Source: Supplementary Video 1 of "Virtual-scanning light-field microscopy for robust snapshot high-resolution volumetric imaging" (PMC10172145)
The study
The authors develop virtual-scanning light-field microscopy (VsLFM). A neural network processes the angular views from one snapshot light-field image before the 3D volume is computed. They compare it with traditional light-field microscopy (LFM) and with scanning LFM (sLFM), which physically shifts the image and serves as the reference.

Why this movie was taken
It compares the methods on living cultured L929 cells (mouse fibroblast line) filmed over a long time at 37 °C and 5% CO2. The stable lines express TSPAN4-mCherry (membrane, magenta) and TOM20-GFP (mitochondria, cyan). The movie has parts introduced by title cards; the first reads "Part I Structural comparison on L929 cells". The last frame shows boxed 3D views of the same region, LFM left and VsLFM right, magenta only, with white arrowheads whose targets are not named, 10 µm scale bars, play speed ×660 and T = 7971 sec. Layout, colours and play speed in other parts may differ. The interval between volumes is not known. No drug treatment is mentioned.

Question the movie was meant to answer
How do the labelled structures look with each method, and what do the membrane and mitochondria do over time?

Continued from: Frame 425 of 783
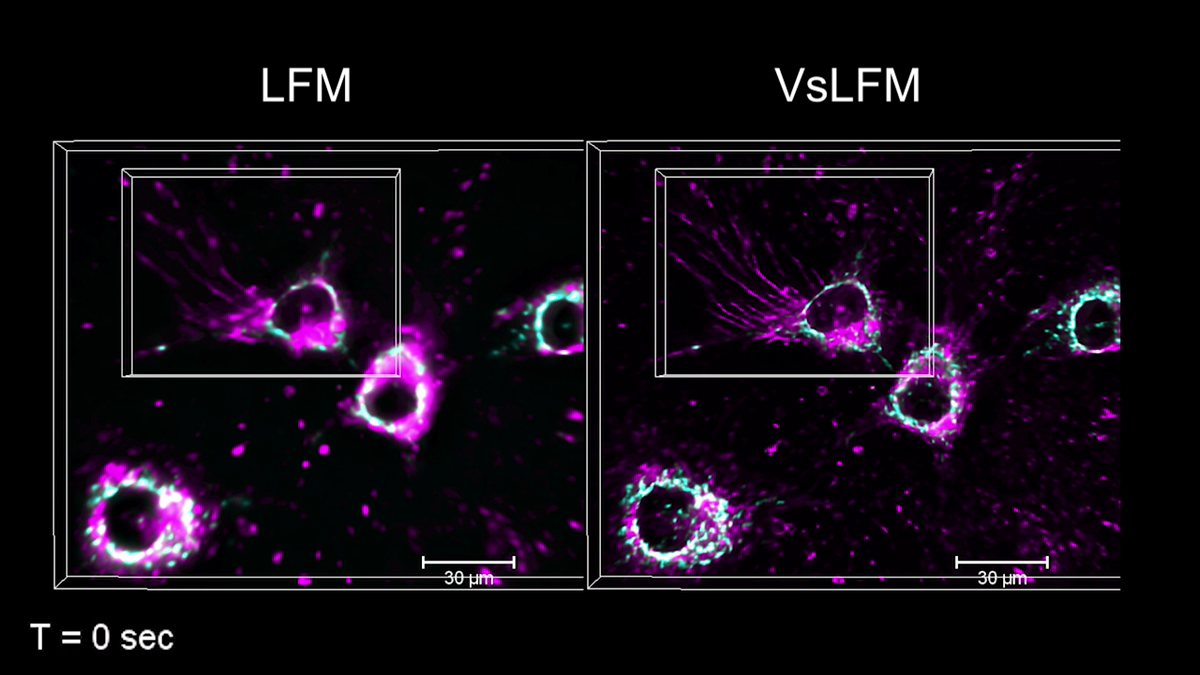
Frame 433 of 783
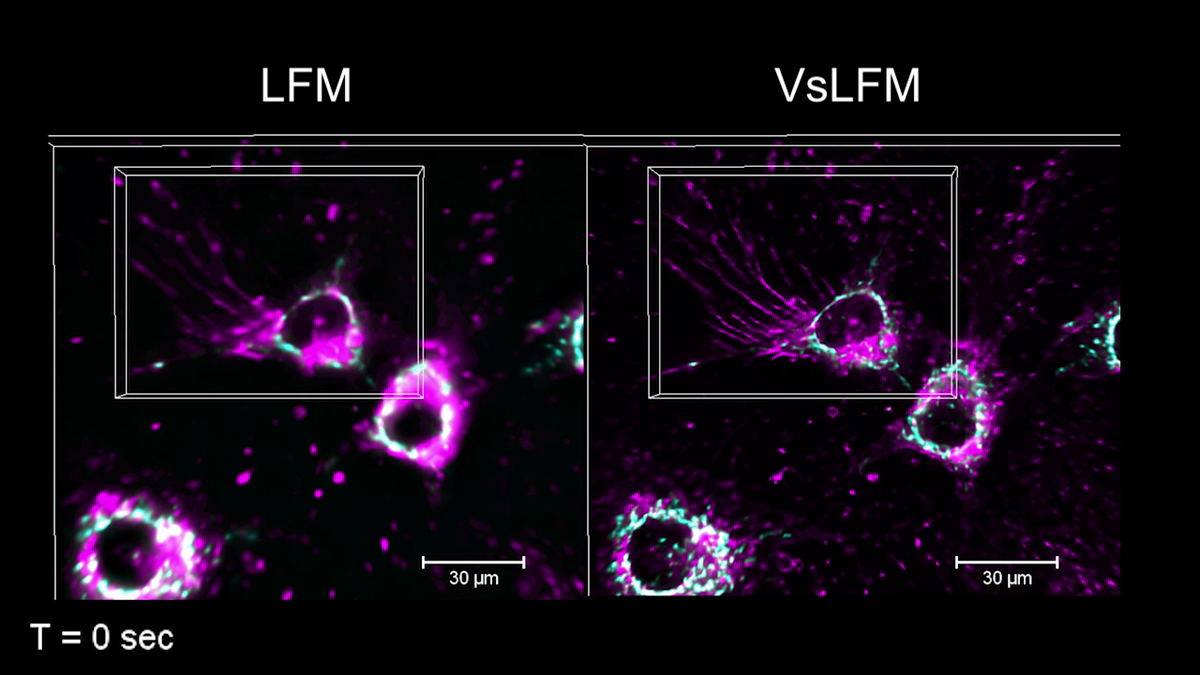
The fibroblasts still show no activity: the clock reads T = 0, and the cells, fibres and spots enlarge together, so the fourth cell's near-disappearance from view is not migration.

The closer view does hint at how far the cytoplasm extends. The isolated cell has a faint TOM20-positive strand roughly 10–20 µm beyond its bright perinuclear mass, and the close neighbour seems to have a dimmer patch on the side facing it. Both appear in LFM and, more weakly, in VsLFM, so they are unlikely to be created by the network. Mitochondria are probably carried along microtubules into thin cytoplasm whose TSPAN4 signal is too weak to outline it. If so, the bright TSPAN4 regions underestimate cell area, and some spots between these cells may be vesicles inside them rather than migrasomes left on the substrate. Directed movement toward a nucleus would favour vesicles; spots that stay put would not settle the matter.

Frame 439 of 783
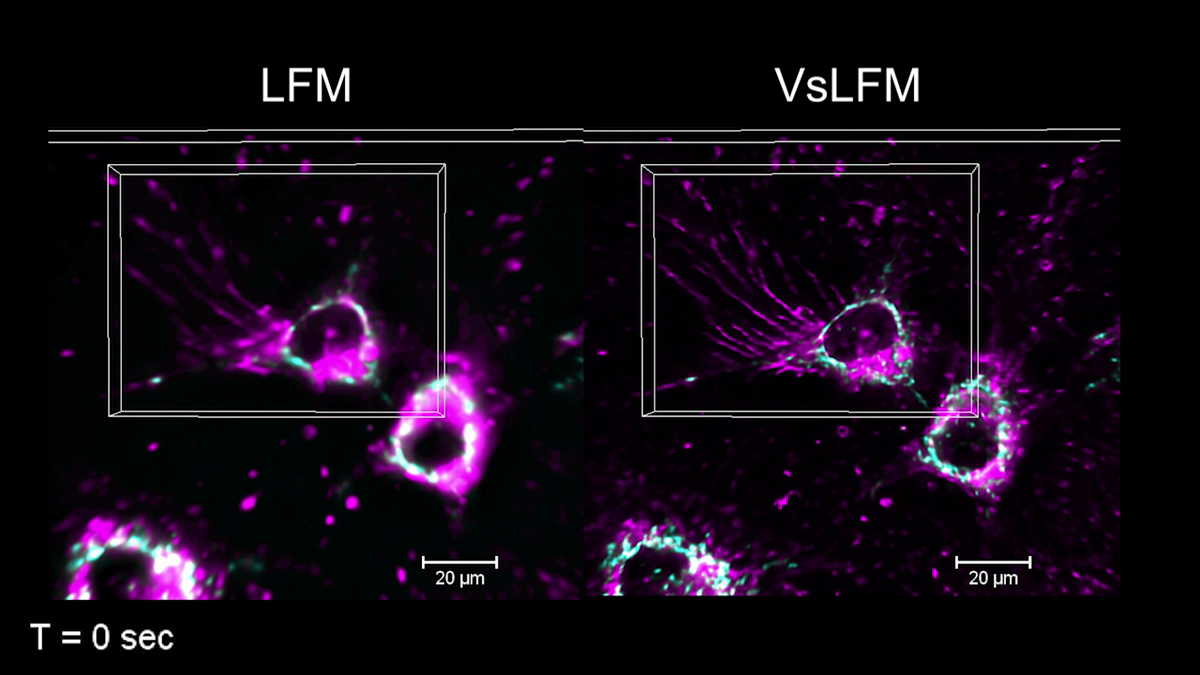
The fibroblasts still have not moved: the clock reads T = 0, and the cells, fibres and spots enlarge together, so the lower cell's partial loss from view is not migration.

The closer view adds a little about the close neighbour. Its TSPAN4 signal draws out into a faint, tapering tip on the side away from the fan-bearing cell. This could be a small trailing tail or a protrusion, and only its later extension or withdrawal would distinguish them.

In LFM, the dim TOM20 patch I assigned to this neighbour lies about 10 µm beyond another pointed corner, with TSPAN4 spots within several micrometres. If that patch is a mitochondrion in thin cytoplasm, the nearest spots are probably vesicles there too, but no visible outline joins them to the cell.

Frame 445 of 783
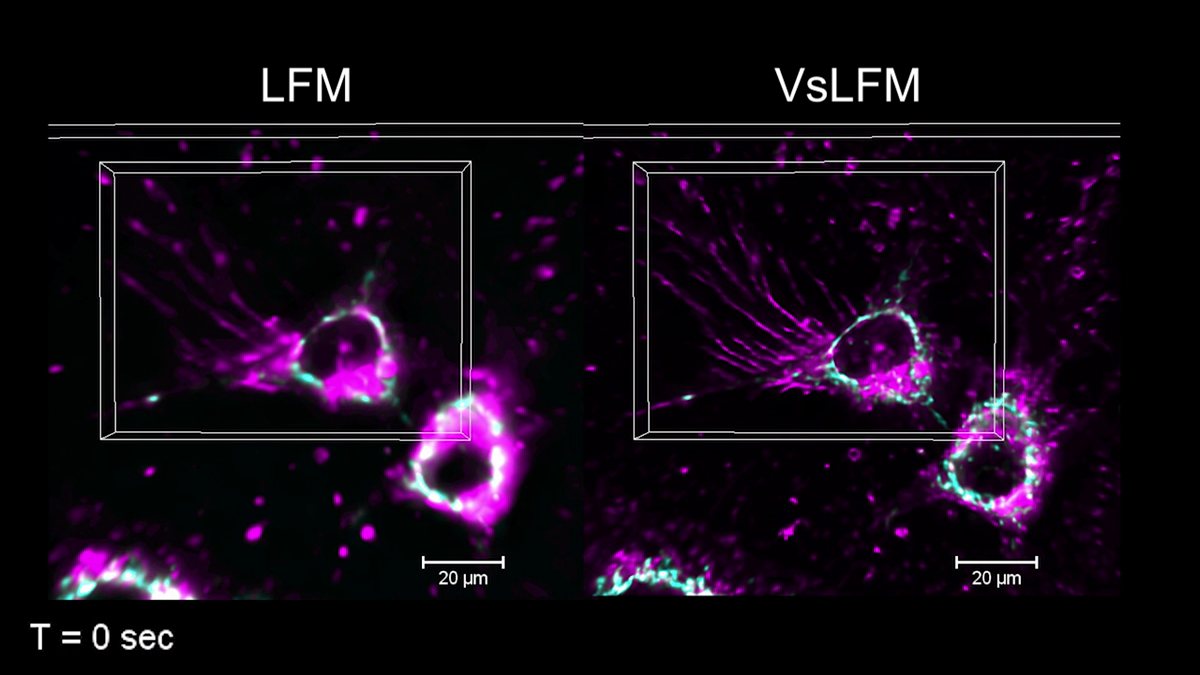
The fibroblasts still have not moved: the clock reads T = 0, and the cells, fibres and spots enlarge together, so the lower cell's further loss from view is not migration.

The closer view shows one detail in the fan-bearing cell. A small TSPAN4 patch lies inside the dark nuclear outline, sharp-edged in neither method but present in both LFM and VsLFM, so the network probably did not create it. TSPAN4 is a membrane protein and is not expected free in the nucleoplasm, so the patch is probably an endosome or a bit of plasma membrane above or below the nucleus, seen through the depth of the volume. Membrane folded into the nucleus is a less likely alternative. If it is a vesicle, it may shift relative to the nuclear outline once time runs, whereas a fold should travel with the nucleus.

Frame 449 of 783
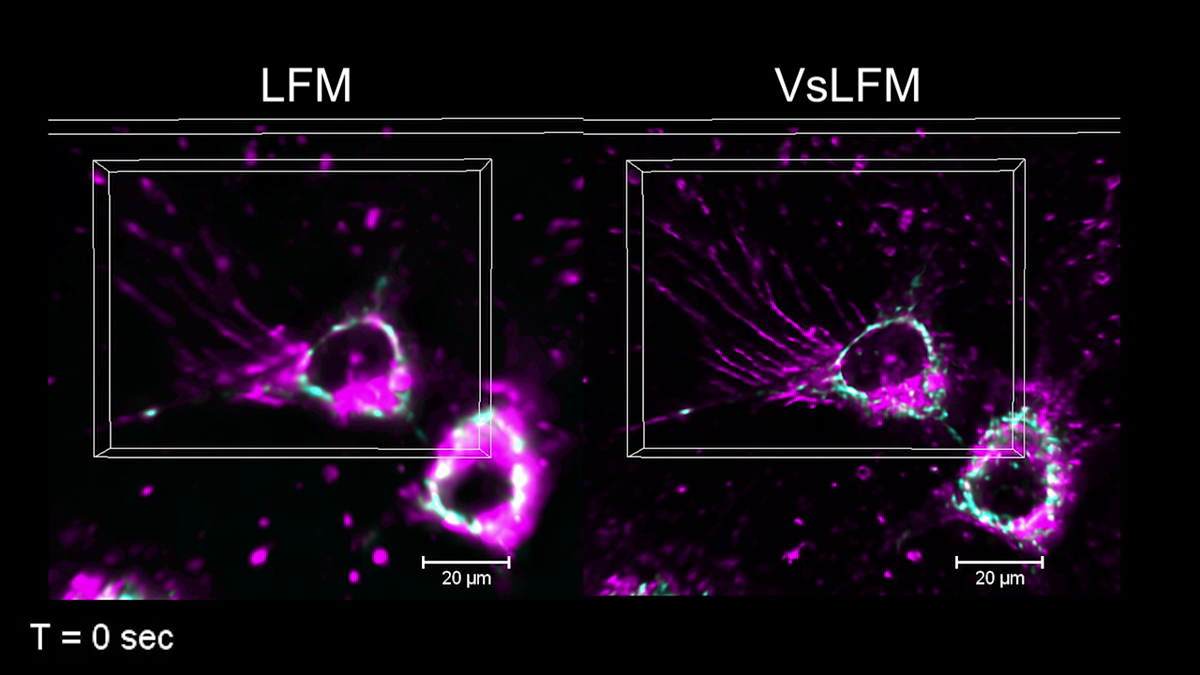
The fibroblasts still have not moved: the clock reads T = 0, and the cells, fibres and spots enlarge together, so the isolated cell's near-loss from view is not migration.

The closer view adds a little about the close neighbour. In LFM, its TOM20 ring puts out a short spur at the pointed corner facing the dim TOM20 patch, within a small TSPAN4-labelled extension. Mitochondria therefore probably enter the base of this extension, which modestly supports my guess that thin cytoplasm continues toward the patch. The gap between them still lacks a visible outline.

The TSPAN4 around this cell also reads differently by method. LFM shows a thick, nearly continuous band, but VsLFM breaks much of it into separate spots. These are probably mainly endosomes and lysosomes packed around the mitochondria, so the LFM band should not be taken as a thickened plasma membrane.

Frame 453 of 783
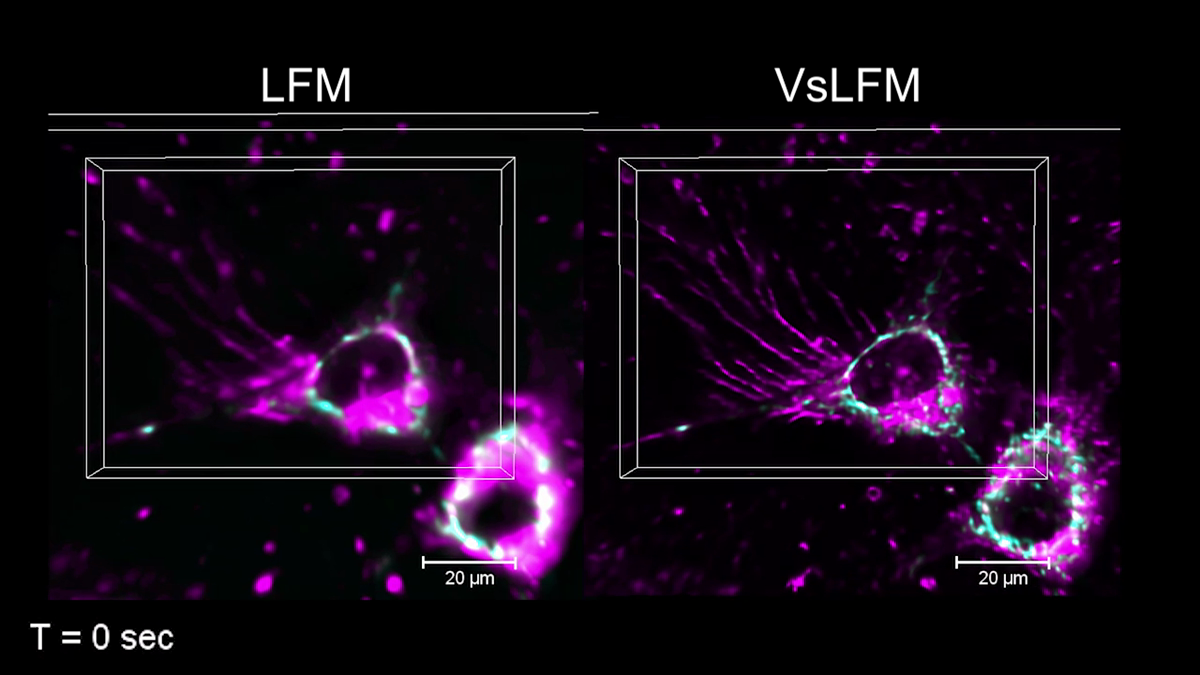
The fibroblasts still have not moved: the clock reads T = 0, and the cells, fibres and spots enlarge together with the scale bar, so the isolated cell's exit from view is not migration.

The closer view adds a little on the fan-bearing cell's side facing its close neighbour. In both LFM and VsLFM, its faint TOM20 strand leaves the corner beside the dense TSPAN4 cluster and ends a few micrometres short of the neighbour's bright signal. Mitochondria are probably carried along microtubules into thin cytoplasm there, with little TSPAN4 to outline it. If the fan marks the rear, this would be cytoplasm toward the front.

A round TSPAN4 body about 4–5 µm wide sits beside the same nucleus, next to the cluster. It is compact in VsLFM as well as LFM, and sLFM showed a similar bright body in the same volume, so it is unlikely to be only LFM blur joining scattered vesicles. It could be a large endolysosome or a tightly packed knot of endosomes; the signal is too bright to tell whether it has an unlabelled interior.

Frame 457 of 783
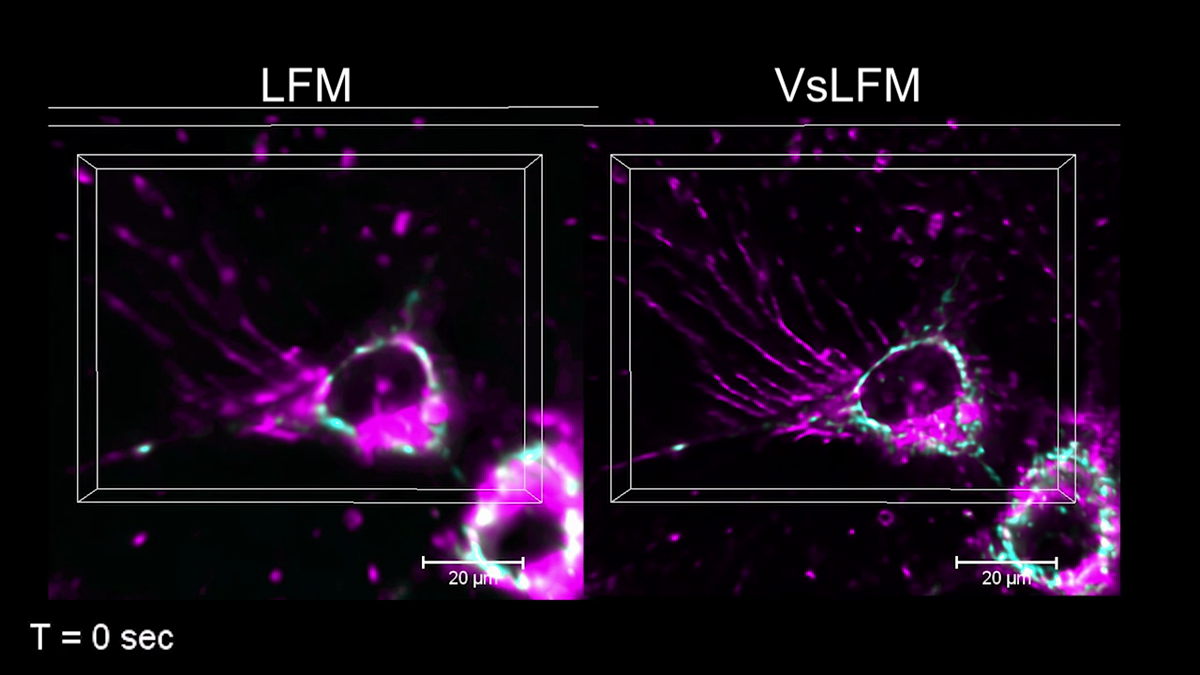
The fibroblasts still have not moved: the clock reads T = 0, and both cells, the fibres and the scale bar enlarge together, so the close neighbour's partial loss from view is not migration.

The closer view adds a little about the TOM20 wisp beside the fan-bearing cell's nucleus, away from the fan's root. In LFM, a faint TSPAN4 haze flanks the wisp's base and seems to taper outward with it, while VsLFM resolves the wisp as a thin, uneven strand with small TSPAN4 spots nearby. Mitochondria therefore probably enter a thin cytoplasmic extension there, carried along microtubules, with endosomes alongside. This modestly supports my view that the bright TSPAN4 regions underestimate cell area, although LFM blur could produce some of the haze. Whether this extension is advancing or withdrawing cannot be told until time runs.

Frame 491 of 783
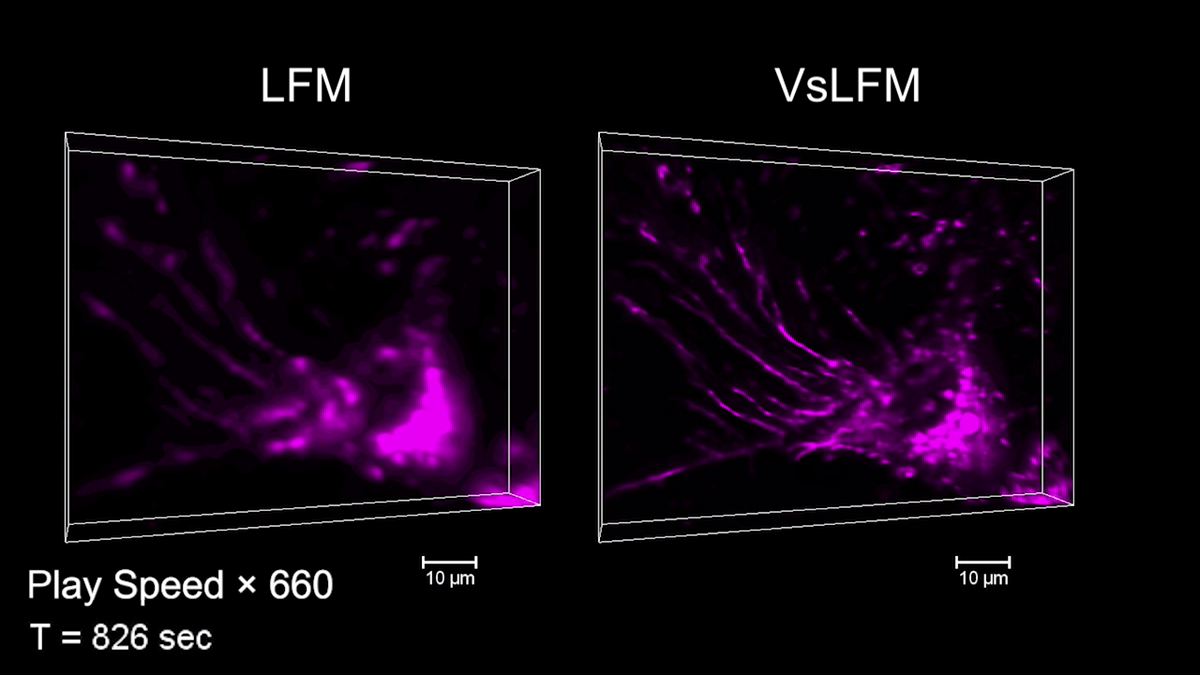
Time now runs, and over the first 14 minutes the fan-bearing fibroblast rearranges its inner membranes while its fibres largely hold. Its TSPAN4-rich cluster changes from a low mass with a separate round body to a tall wedge along the nuclear side facing the close neighbour. The round body joins the mass by about 350 s, and VsLFM still resolves spots within the wedge. Motors are probably carrying endosomes and lysosomes along microtubules, though nuclear rotation or a change in cell thickness could contribute; the view also turns, but only modestly.

The spot within the nuclear outline persists. It fades in LFM after about 455 s, but VsLFM follows it throughout, apparently nearing the nuclear side where the wedge forms. Part of that shift comes from the turning view, because a spot at another depth slides against the nucleus, so this does not yet separate a vesicle above or below the nucleus from a fold.

The main fibres keep their outer ends, as anchored retraction fibres should, and none clearly advances at its tip. The cell body shows no clear displacement beyond the changing perspective, so migration away from the fan is not yet shown. TOM20 is no longer displayed, leaving the distant mitochondrial body's fate unknown.

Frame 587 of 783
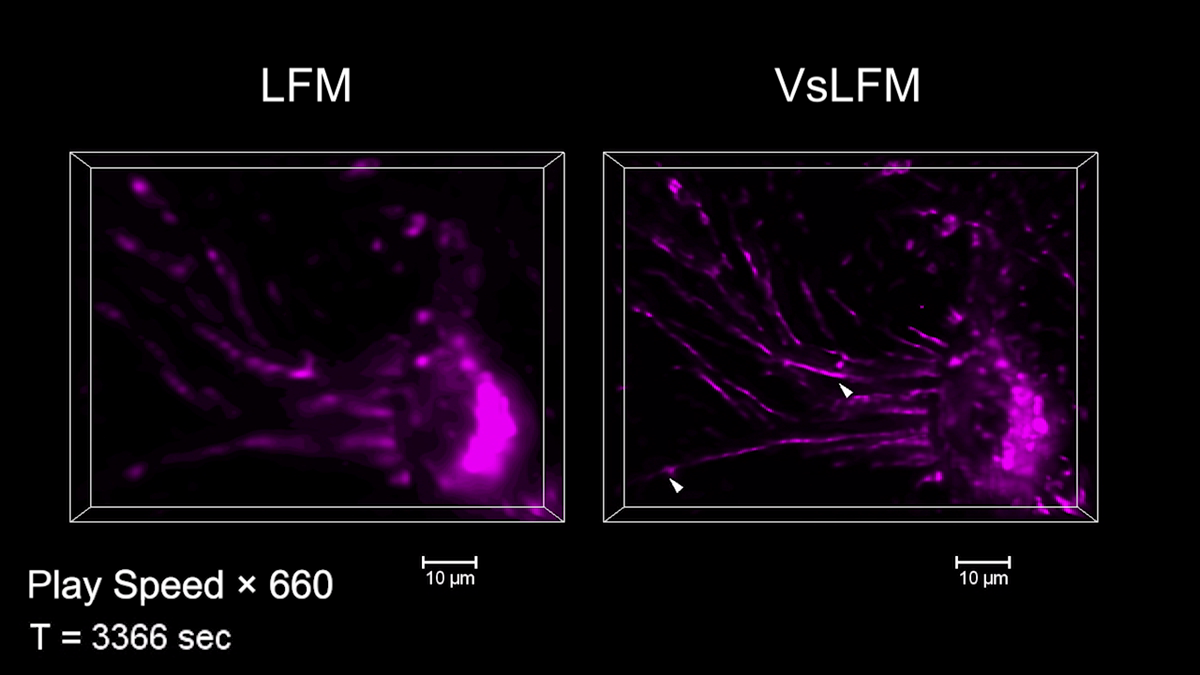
The fibroblast is now crawling away from its fan, pulling out new fibre as it goes, which strongly supports retraction fibres. Between the similar views at 1249 and 2943 s, its nucleus and TSPAN4-rich cluster shift about 6–7 µm while most outer fibre ends hold, roughly 14 µm/h on average. The pace picks up, with the cluster reaching about 20 µm/h after 2680 s. Between about 1700 and 2700 s the crowded root opens into straight, nearly parallel fibres reaching a broad rear edge. Membrane is probably drawn from the body between remaining adhesions as myosin retracts the rear. New segments bend from the older oblique fibres, perhaps recording a change in direction.

The cluster stays on the side away from the fan, so my guess that this is the front fits better. The nuclear spot drifts to the upper nuclear margin by about 2360 s, which favours a vesicle over a fold.

Arrowheads, present by 2096 s, mark two TSPAN4 swellings: one beside an upper fibre, the other on the lowest process, within about 2 µm of where the TOM20-positive body lay at T = 0. The process beyond this lower swelling, about 7 µm long, fades, so it may have withdrawn or thinned. Both swellings persist in VsLFM as migrasomes could, but clear growth is not seen.

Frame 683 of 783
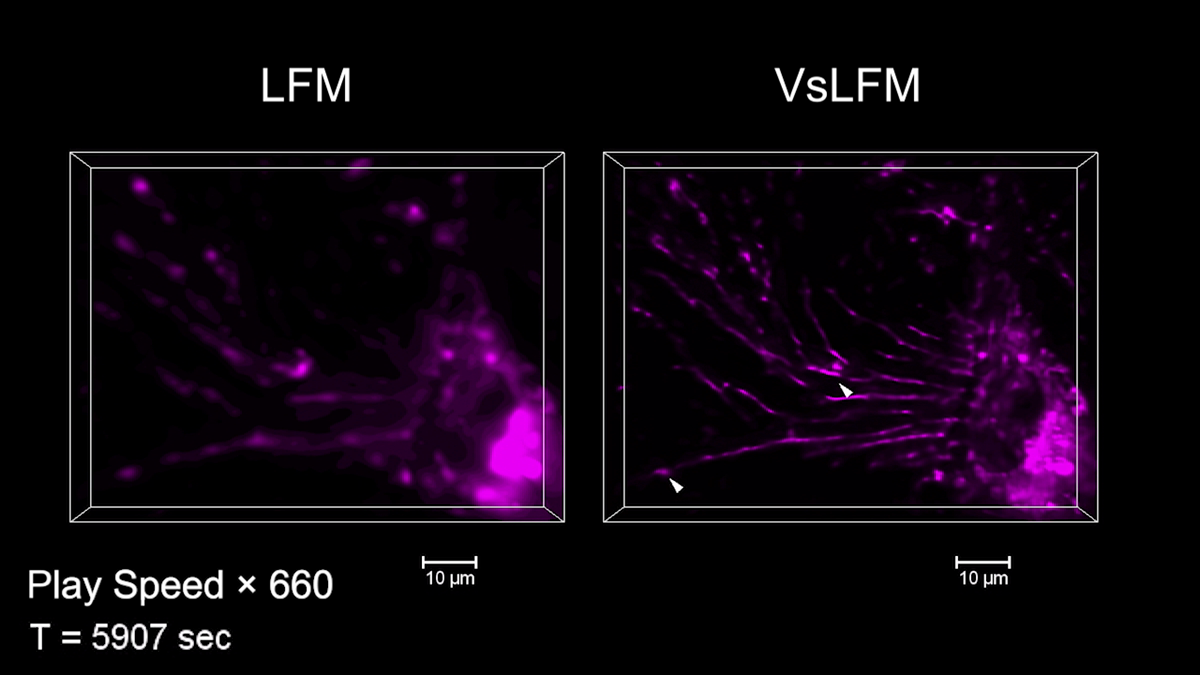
The fibroblast keeps crawling away from its fan, but it slows and its rear then almost stops. The rear edge withdraws about 5 µm between roughly 3260 and 4850 s, about 11–12 µm/h, and hardly moves from then to 5907 s. The TSPAN4-rich cluster follows a similar course. Short fibres on the upper flank become longer, curved threads while most outer ends hold, so membrane is probably still drawn into tethers while the rear retracts between adhesions.

The cluster changes mainly by about 4640 s, from a tall crescent to a lower mass beside the nucleus, on the side away from the fan. Endosomes and lysosomes may be following a reoriented centrosome, though nuclear rotation could also do this. By then the leading side is reaching the edge of the imaged volume, so the front's behaviour can no longer be followed.

The outer fan dims by about a fifth in both LFM and VsLFM while spots on it remain. Tethers may be thinning and leaving migrasomes, but bleaching probably contributes. The upper arrowed swelling varies in breadth in LFM, while VsLFM shows several bright pieces there, so growth of one migrasome is unproven. The lower one brightens briefly near 4300 s and shifts about 1.5 µm outward, then fades again, so it shows no sustained growth and its process is not retracting toward the cell.

